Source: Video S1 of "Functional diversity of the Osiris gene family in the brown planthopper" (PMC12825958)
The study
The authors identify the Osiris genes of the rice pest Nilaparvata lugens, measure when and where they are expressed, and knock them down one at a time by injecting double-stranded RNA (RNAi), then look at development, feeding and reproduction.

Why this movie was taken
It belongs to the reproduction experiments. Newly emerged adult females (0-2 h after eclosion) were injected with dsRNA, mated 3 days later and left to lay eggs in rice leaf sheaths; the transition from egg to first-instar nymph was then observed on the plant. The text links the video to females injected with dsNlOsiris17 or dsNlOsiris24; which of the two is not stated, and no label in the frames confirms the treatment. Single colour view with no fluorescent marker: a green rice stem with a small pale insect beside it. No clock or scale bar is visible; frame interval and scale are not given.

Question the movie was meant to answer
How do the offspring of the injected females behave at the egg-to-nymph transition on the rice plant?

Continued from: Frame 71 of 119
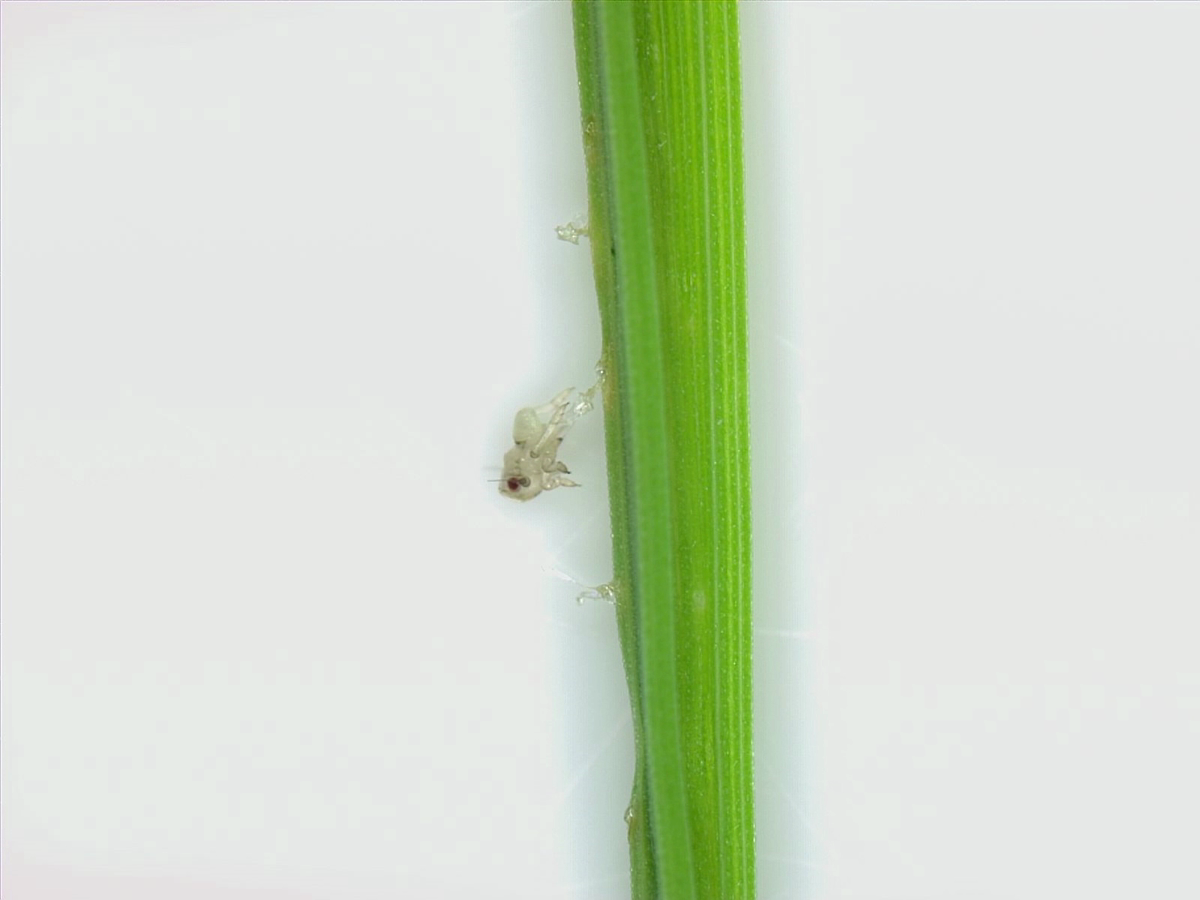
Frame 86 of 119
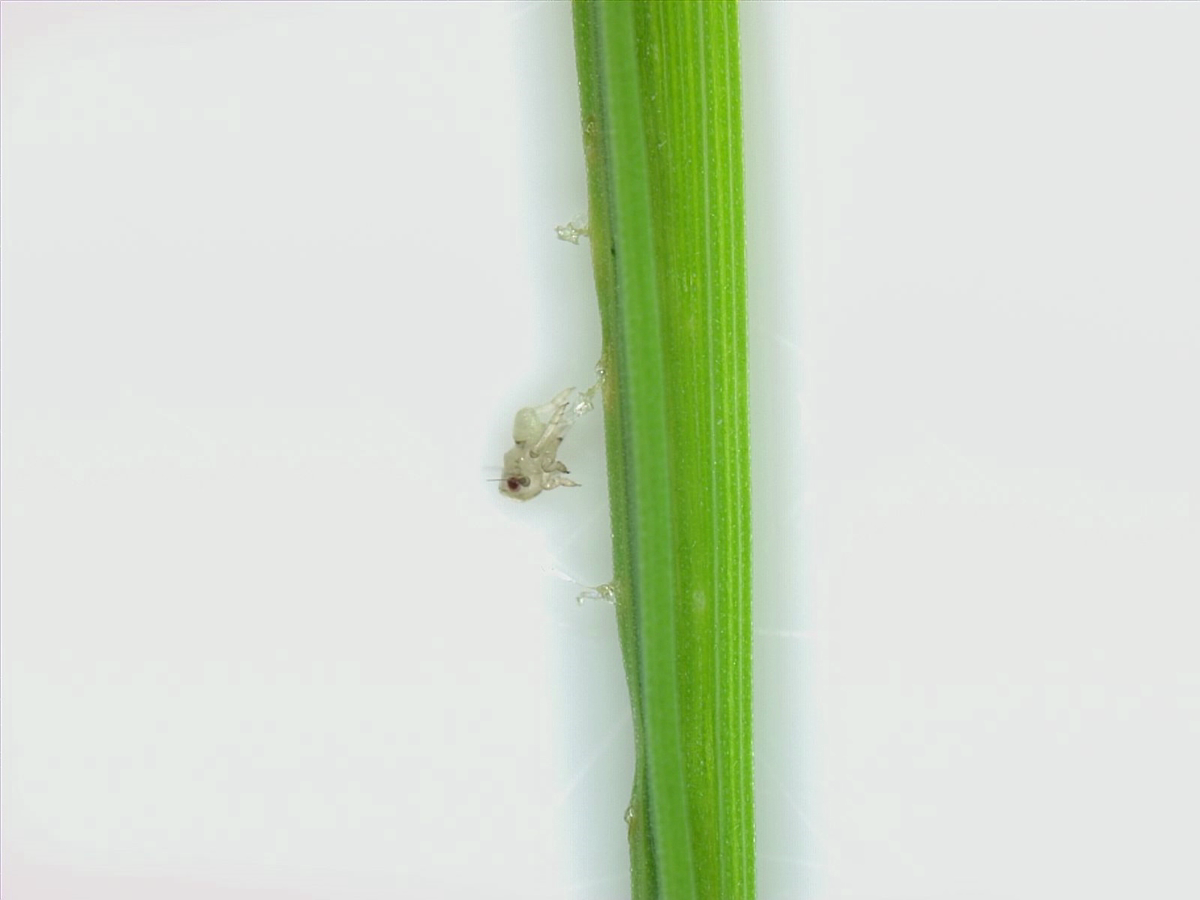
The nymph rests between efforts and makes no visible progress toward release. Its head, antenna, legs and abdomen keep the pose they settled into after the rear leg was withdrawn, and any small antennal difference is too slight to call a movement. The earlier bouts were also separated by still periods, so this pause fits intermittent effort, but it could equally be fatigue or weakness.

The body neither sags nor slips, and both visible rear-leg tips stay short of the clear strand. This supports the view that the faint film between the strand and the leg bases, probably embryonic cuticle, carries the weight, though what it grips there remains hidden. The lack of creep suggests the film holds this static load without stretching or peeling. Quiet hanging cannot separate incomplete shedding from a normal rest while the new cuticle stiffens.

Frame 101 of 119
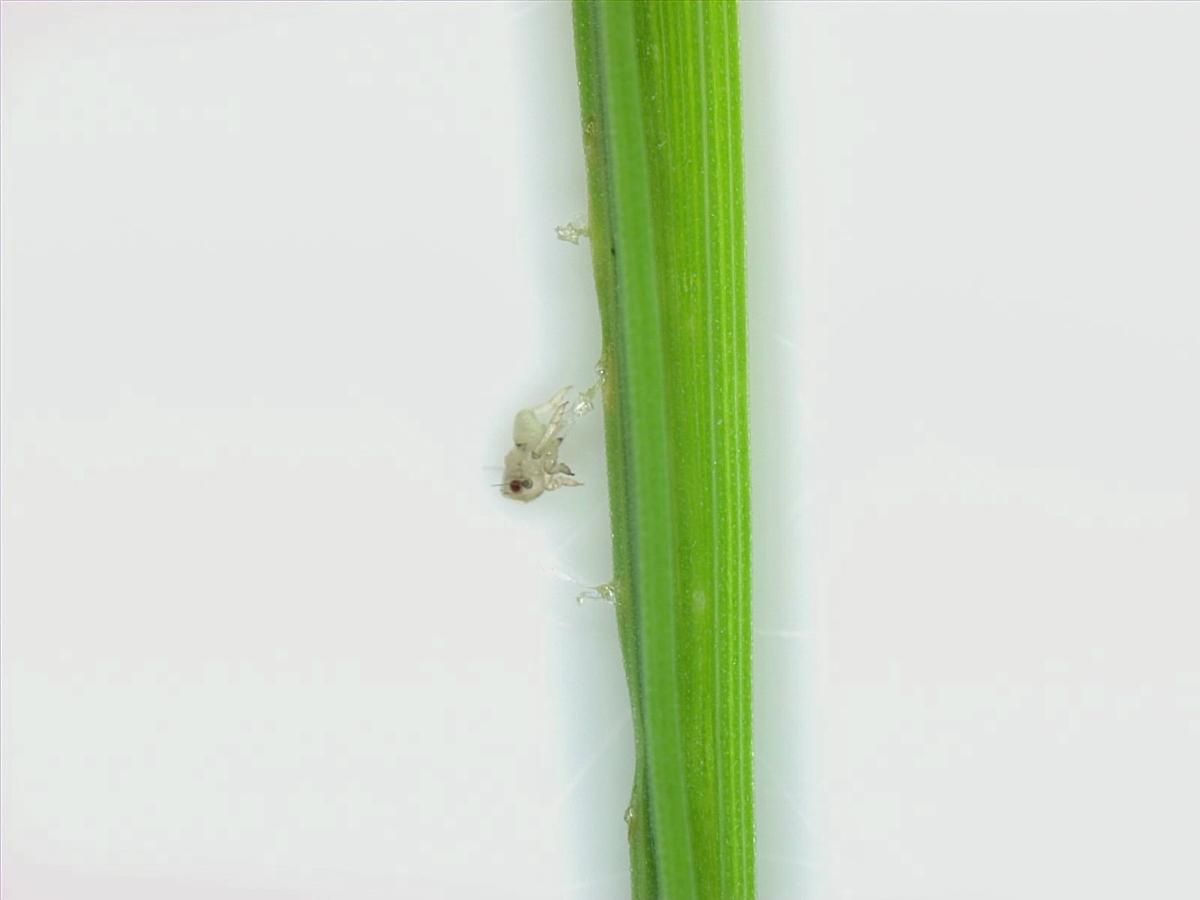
The nymph makes another small postural adjustment, still without release. After a quiet first half, its head and thorax ease lower and slightly toward the rice sheath, the antenna tilts to a new angle, and the two plant-side front legs carry their tips a little closer to the stem. Head, thorax and abdomen shift together as a turn of about two degrees, centred near the film between body and strand, so the insect mostly swings on its tether as one piece. One plant-side leg moves farther than this turn explains, so some of its own muscles are probably at work; the rest could be a push from hidden legs or a relaxation under gravity.

This is weaker evidence of effort than the earlier burst, but it shows that the tether still lets the body turn, like a hinge, without letting go. The legs still grip nothing, and the clear strand neither slides nor tears. The nymph probably keeps some motor control but gains no visible ground against the remnant; incomplete shedding and slow normal release both remain possible.

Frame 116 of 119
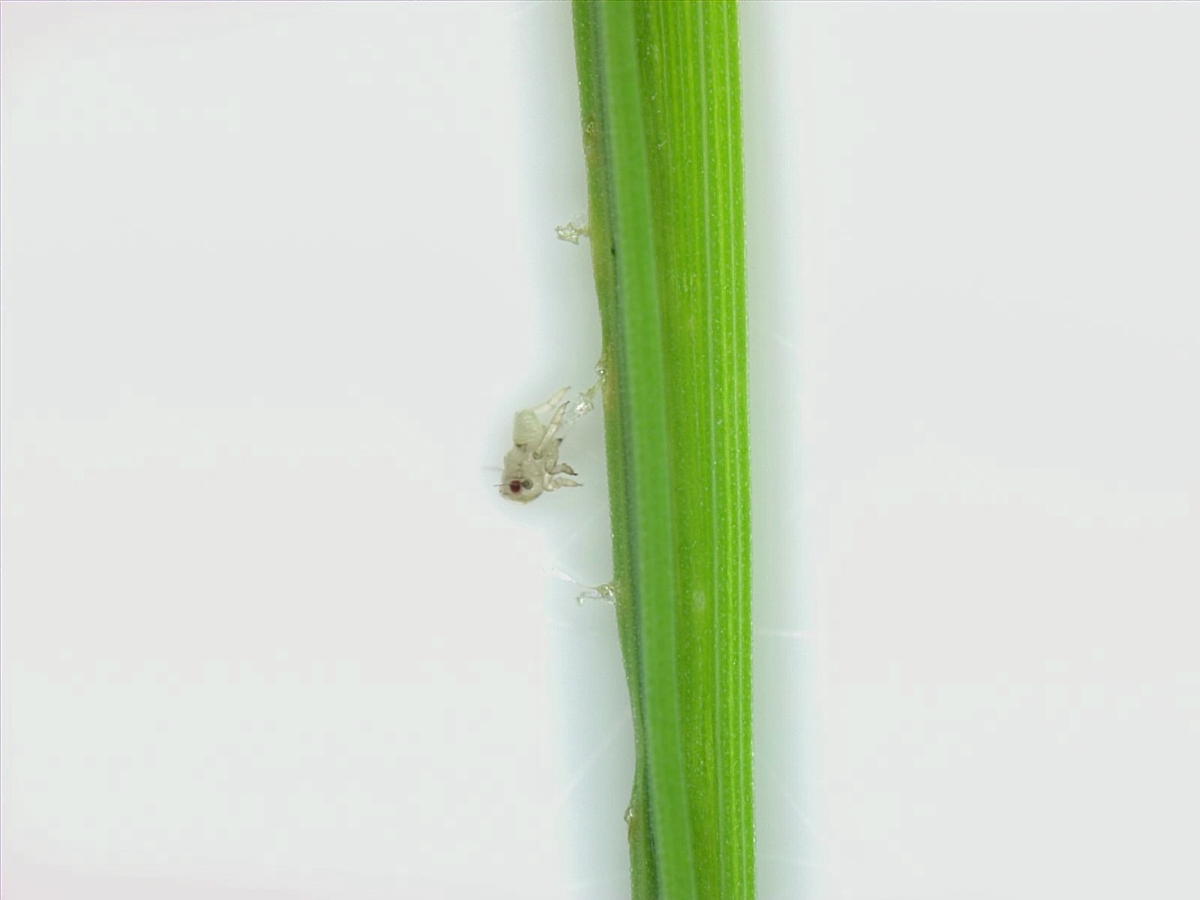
The nymph is again in a quiet phase and remains suspended close to the end of the movie. Its head and thorax hold the lowered pose from the last bout, while the middle plant-side leg extends its tip very slightly toward the sheath without reaching it. The abdomen changes a little more: its smooth, rounded outline becomes more angular and its segment lines reappear. Contracting abdominal muscles or a shift of body fluid could do this, and other insects use abdominal pumping to work out of old cuticle, but a slight roll or sharper focus would look similar.

The clear strand neither slides nor tears, and the body does not move away from it. The nymph can move its legs and forebody, and both long rear legs now stand clear of the strand, yet no bout has freed the body. This favours a local attachment to unshed embryonic cuticle over paralysis. Without a time scale, an untreated nymph or a confirmed treatment, slow normal release remains possible and Osiris knockdown cannot be named as the cause.

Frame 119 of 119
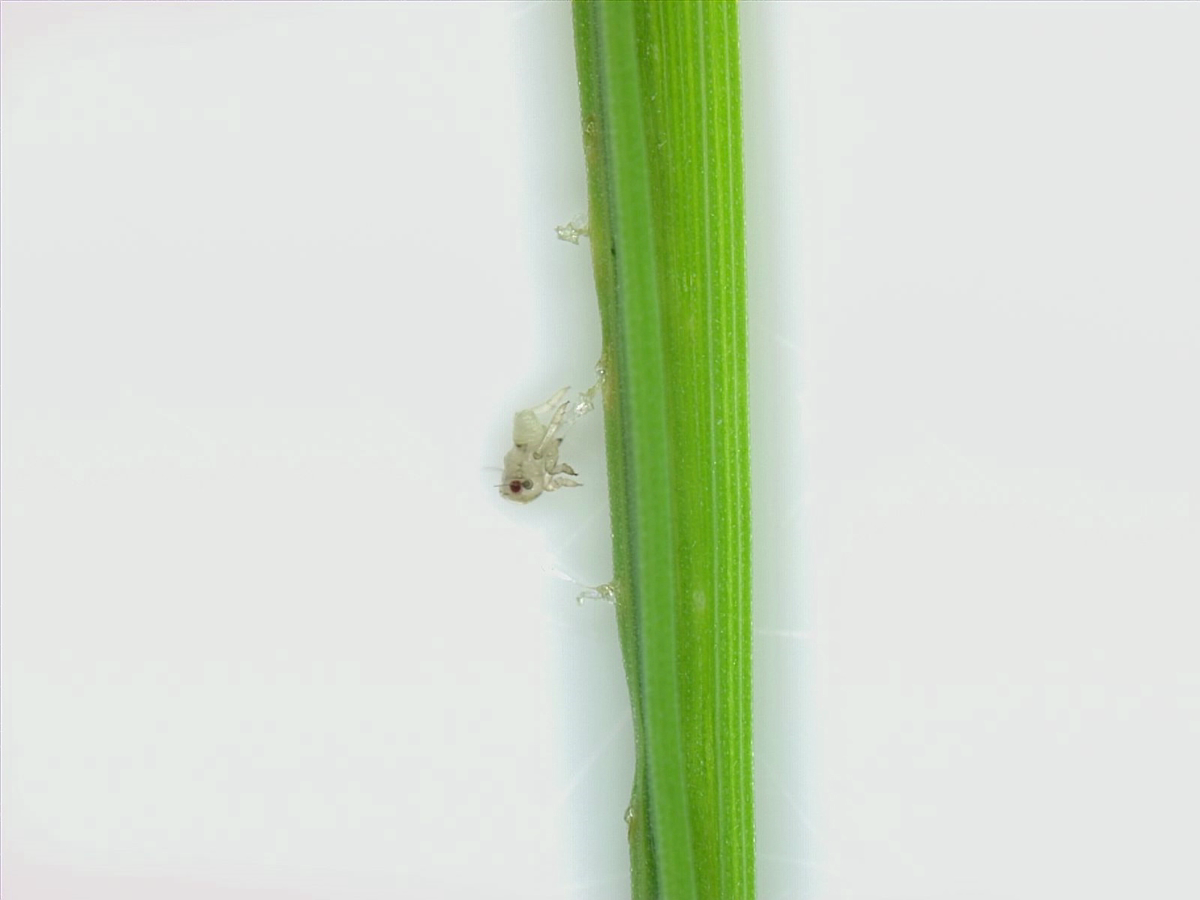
The nymph makes no visible movement over the last few frames and ends the movie still hanging from its hatching remnant. Its abdomen keeps its angular outline and segment lines without any rhythmic change, so the pumping I suggested earlier gains no support, although so short an interval could miss a slow cycle.

Across the movie, the nymph moved its head, body and legs in separate bouts, which argues against death or general paralysis. The nearer hind leg, held at the strand for the first third, drew away from it, but no bout freed the body or gave it a foothold on the rice sheath. The most likely reading is that embryonic cuticle remains caught near the leg bases, where the film's contact is too faint to resolve. Poor cuticle separation after maternal Osiris knockdown could cause this, but so could weak effort, or the nymph could simply be releasing slowly. Deciding would need control nymphs, a time scale and a confirmed treatment.

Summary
Brown planthopper eggs sit inside the rice leaf sheath. In planthoppers generally, the hatching nymph pushes out through the egg cap, sheds a thin embryonic cuticle and walks off. That takes cleanly separated cuticle, working muscle and usually a foothold. Here the nymph was already out at frame 1, pale and hanging from a clear remnant, probably embryonic cuticle, whose faint film runs toward the underside near its leg bases.

It hung still until one leg twitched at frame 14, followed a small shift of the plant at frame 16, and lifted its head at frame 18. Between about frames 22 and 27 it kicked a rear leg, dropped its head and folded a plant-side leg in one fast burst. It then sank and rolled slowly to frame 41. Through all this its nearer hind leg kept its tip at the remnant; from frame 42 that tip drew away while the other rear leg reached toward the remnant. By frame 60 the second leg had withdrawn too, and the body had swung a few degrees on its tether. After a rest (frames 61 to about 95) it swung slightly again by frame 101, then stayed almost still to frame 119. The nymph was alive and could move, but its body neither came free nor gripped the sheath. The exact point of attachment remains hidden.

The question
The movie answers this partly. It shows one nymph, past egg exit, that moves in separate bouts but stays suspended from its hatching remnant throughout. Frames 14, 18, 22 to 27 and 42 to 60 show movement, which argues against death or general paralysis; frames 1 and 119 show that it does not release. The likeliest reading is embryonic cuticle caught near the leg bases, with one hind leg perhaps slipping free, but weak effort or slow normal release would look similar.

The movie cannot say how often offspring behave this way, or whether NlOsiris17 or NlOsiris24 knockdown is responsible. It shows no control, time scale or confirmed treatment, and the egg exit itself is missing. In locusts, RNAi against chitinases that digest the embryonic cuticle delays or blocks hatching [PMC9775170], so a cuticle-separation fault is a plausible route, but nothing here tests it.

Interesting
1. Similar empty remnants protrude from the sheath above and below the nymph. Siblings may have detached successfully, so any defect would be partial, or they may have fallen off and died. I am fairly sure these are hatching remnants, but not of the siblings' fate. Filming whole egg rows and counting walkers, hanging nymphs and Osiris transcript levels would test this.

2. The nearer hind leg's tip holds still at the remnant to frame 41 while the rest of the body moves, then leaves it although the remnant does not shift. The leg may have slipped out of its embryonic sheath, which would be slow progress rather than complete failure, or the claw may merely have let go. I am confident of the movement, not of its meaning. Higher magnification until release or death, in control and knockdown nymphs, would show whether cuticle peels off leg by leg.

3. The sheath is browned where the remnant is anchored. This may be a wound or defence response to egg laying, which in some rice varieties can kill planthopper eggs [PMC5026402]. The discolouration is visible, but its cause is a guess. Comparing egg-bearing, needle-wounded and intact sheaths for browning and hatching success would separate a plant effect from RNAi.

